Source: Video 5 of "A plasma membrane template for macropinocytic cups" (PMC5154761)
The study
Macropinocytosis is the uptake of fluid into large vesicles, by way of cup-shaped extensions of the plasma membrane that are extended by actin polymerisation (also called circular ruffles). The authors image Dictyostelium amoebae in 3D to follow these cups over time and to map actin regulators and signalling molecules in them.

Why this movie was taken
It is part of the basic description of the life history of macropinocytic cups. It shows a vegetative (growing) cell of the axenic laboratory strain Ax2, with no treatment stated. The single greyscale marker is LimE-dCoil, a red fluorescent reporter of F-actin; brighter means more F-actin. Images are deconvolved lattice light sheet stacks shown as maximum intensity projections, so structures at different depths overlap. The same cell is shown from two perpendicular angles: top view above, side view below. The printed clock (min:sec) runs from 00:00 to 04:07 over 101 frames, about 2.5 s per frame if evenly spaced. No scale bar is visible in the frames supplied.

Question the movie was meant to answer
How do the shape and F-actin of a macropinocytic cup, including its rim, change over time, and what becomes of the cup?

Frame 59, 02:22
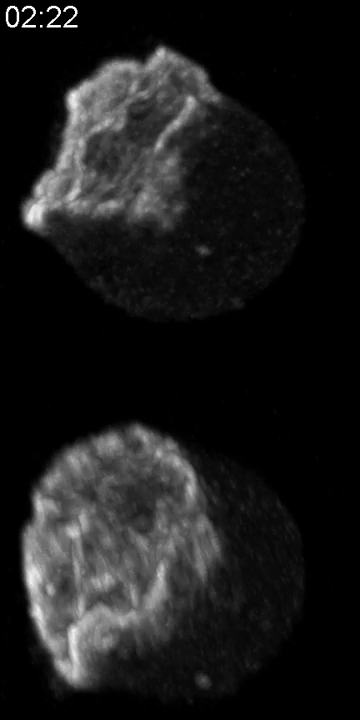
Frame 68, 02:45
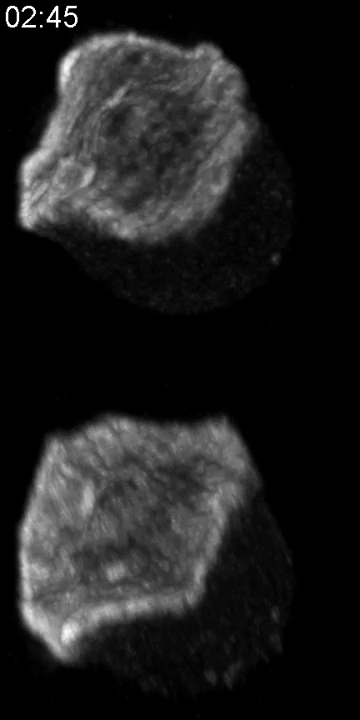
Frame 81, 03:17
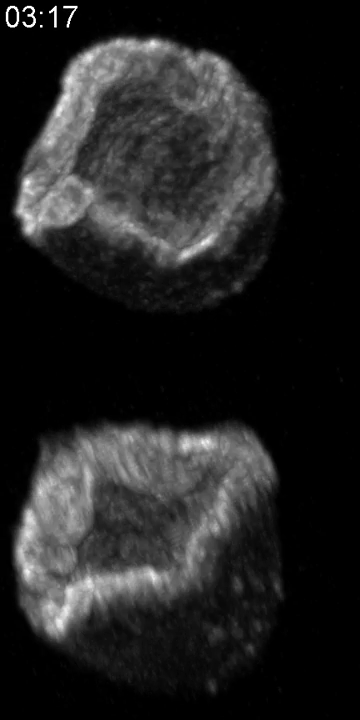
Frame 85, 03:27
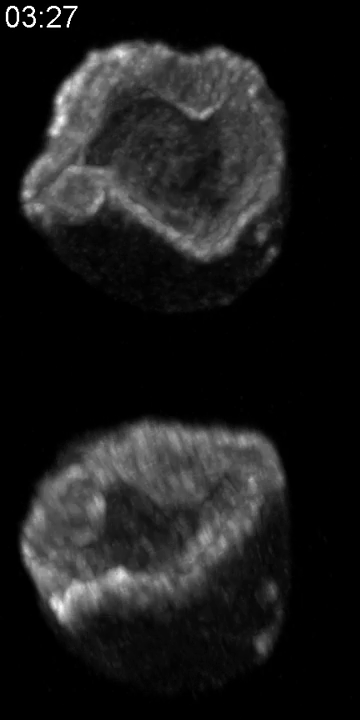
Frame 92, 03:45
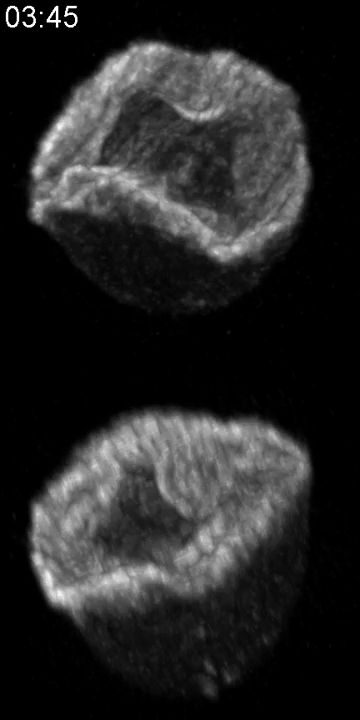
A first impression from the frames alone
The near-spherical side pocket may be the remnant of a smaller cup that never fully merged. Seen: at 02:10 to 02:22 the side view shows a thin curved, then straight, F-actin line partitioning one side of the territory. At 02:27 to 02:32 its upper end joins a bright stroke at the rim. At 02:40 an angular compartment occupies the same place, becomes an oval by 03:02 and a near-spherical rimmed body at 03:27 to 03:30, then flattens and is reduced to a small loop. Inference: the partition, pocket and loop may be one continuous structure, so fusion of neighbouring cups may be incomplete and leave a nested daughter compartment that resolves over a minute or so. The notes treated the ridges and the oval as separate events.

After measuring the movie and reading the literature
An inner wall precedes a pocket in a cup
In one amoeba, an actin wall stands for a short time inside a large drinking cup, and a rounded side pocket then appears at its upper part and lasts tens of seconds; whether the wall is left over from smaller cups that joined is untested.

The inherited-wall idea could not be properly tested. It needs the original volumes, a PIP3 or Ras reporter and a fluid dye, none of which is in this movie, and the one lineage test that could be tried was inconclusive. Everything below is one event in one cell.

After the first cup closes, three small actin-rich ruffles or cups appear on the left side (frames 38-44). They come to occupy one territory that opens as a large second cup. The first reader saw an actin line dividing it, and later a rounded body in the same corner.

Both are real. The two views share the x axis. At frames 60-67 the ridges in the two views stay within 3 pixels while moving from about x 75-78 to 88-89; six of these eight frames, 62-67, stand clear of the interior null, and frames 60-61 do not. Outside this run the traces often disagree. The lower wall is strong at frame 64, 12.3 against a null mean of 3.0, and falls to 4.4 at frame 68, but rises above the null again at frames 71-73, so its complete loss is not shown. The upper part appears to bow and round into a loop when viewed frame by frame, though tracing is weak at frames 69-77. The resulting body has a matching right edge in both views in 11 of 11 frames, 78-88, and a bright outline in both at about frames 82-86. It is a thick lens rather than a sphere. It then flattens, and a small loop near the rim remains in the last frame, so it does not clearly resolve. I put wall-to-pocket continuity at about 70%.

The wall's origin is inferred. Position matches the small left cup's inner wall in 3 of 5 frames, 53-57, and fails at 55-56; earlier frames are too crowded to follow one ring. An inherited shared wall, about 45%, is only slightly ahead of a stalled split, about 35%. Video 3 has a septum beside a closed ring but also an inner arc growing from a rim without an obvious merger. The full sequence recurs in 0 of 4 other movies opened.

The paper prints only the first cup from this movie (Fig 1F) and counts splitting; keyword searches found no merging or partition. Later work already says that Dictyostelium cups fuse and can release several macropinosomes and that cups coalesce. What is left as new is small: one example of a wall inside a cup that precedes a side pocket.

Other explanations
(a) A ridge newly raised inside one patch, a stalled split. For: splitting is the paper's main route (94 of 152) and Video 3 shows an arc growing from a rim. Against: the septum is already there as the territory becomes cup-like. About 35%.
(b) The pocket is a separate rim or wall infolding that appears where the septum was. For: infolded lobes occur in both cups of this movie, and tracing is weak at f69-77. Against: frame-by-frame rounding of the upper septum, and matched edges in both views. About 25%.
(c) Projection of unrelated folds. Against: matched x at f62-67 and f78-88; for: mismatches outside those runs. About 5-10%.
(d) A sealed macropinosome. Not testable here; against it, actin persists for tens of seconds at the rim, whereas sealed macropinosomes are reported to keep their coat for some seconds. About 10%.
(a) concerns the wall's origin and (b)-(d) the pocket, so they do not sum to one.

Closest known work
Nearest: PMC7616836 (opened by keyword), which states that Dictyostelium cups are seen 'splitting, fusing, fading away' and that most close to release one or several macropinosomes. Same: cup fusion, several products. Left as new: a single description of a wall inside a cup preceding a side pocket; cup fusion itself is not new.
PMC8560551 (opened by keyword): cups multiply or reduce by splitting and coalescence, citing the source paper; in simulations split patches merge with existing ones. Differs: simulation, no relict wall in passages read.
PMC7614961 (opened by keyword): split domains, and successive small macropinosomes by basal closure from one domain. Differs: no inherited wall in passages read.
PMC8355319 (opened by keyword): macrophage ruffles collide and one ruffle area often yields several macropinosomes; under PI3K inhibition spherical forms collapse unsealed. Differs: cell type.
PMC7416115 (opened by keyword): patches split and persist in an RGBARG mutant; no merging match.

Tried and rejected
Wide-window tracing is not discriminating at f50-59, where the null window holds the opposite wall, and jumps between lines at f69-77; narrow-window tracing with interior nulls was used, but its values also go against complete loss of the lower wall (f71-73). Matching the small ring to the arch agreed in 3 of 5 frames, so lineage is left as inferred. Top-view edges do not follow the pocket after f88. Unrelated projection is unlikely but not excluded outside the matched runs. Resolution by 03:45 is not supported: a loop remains at f101. Volume was not measured.

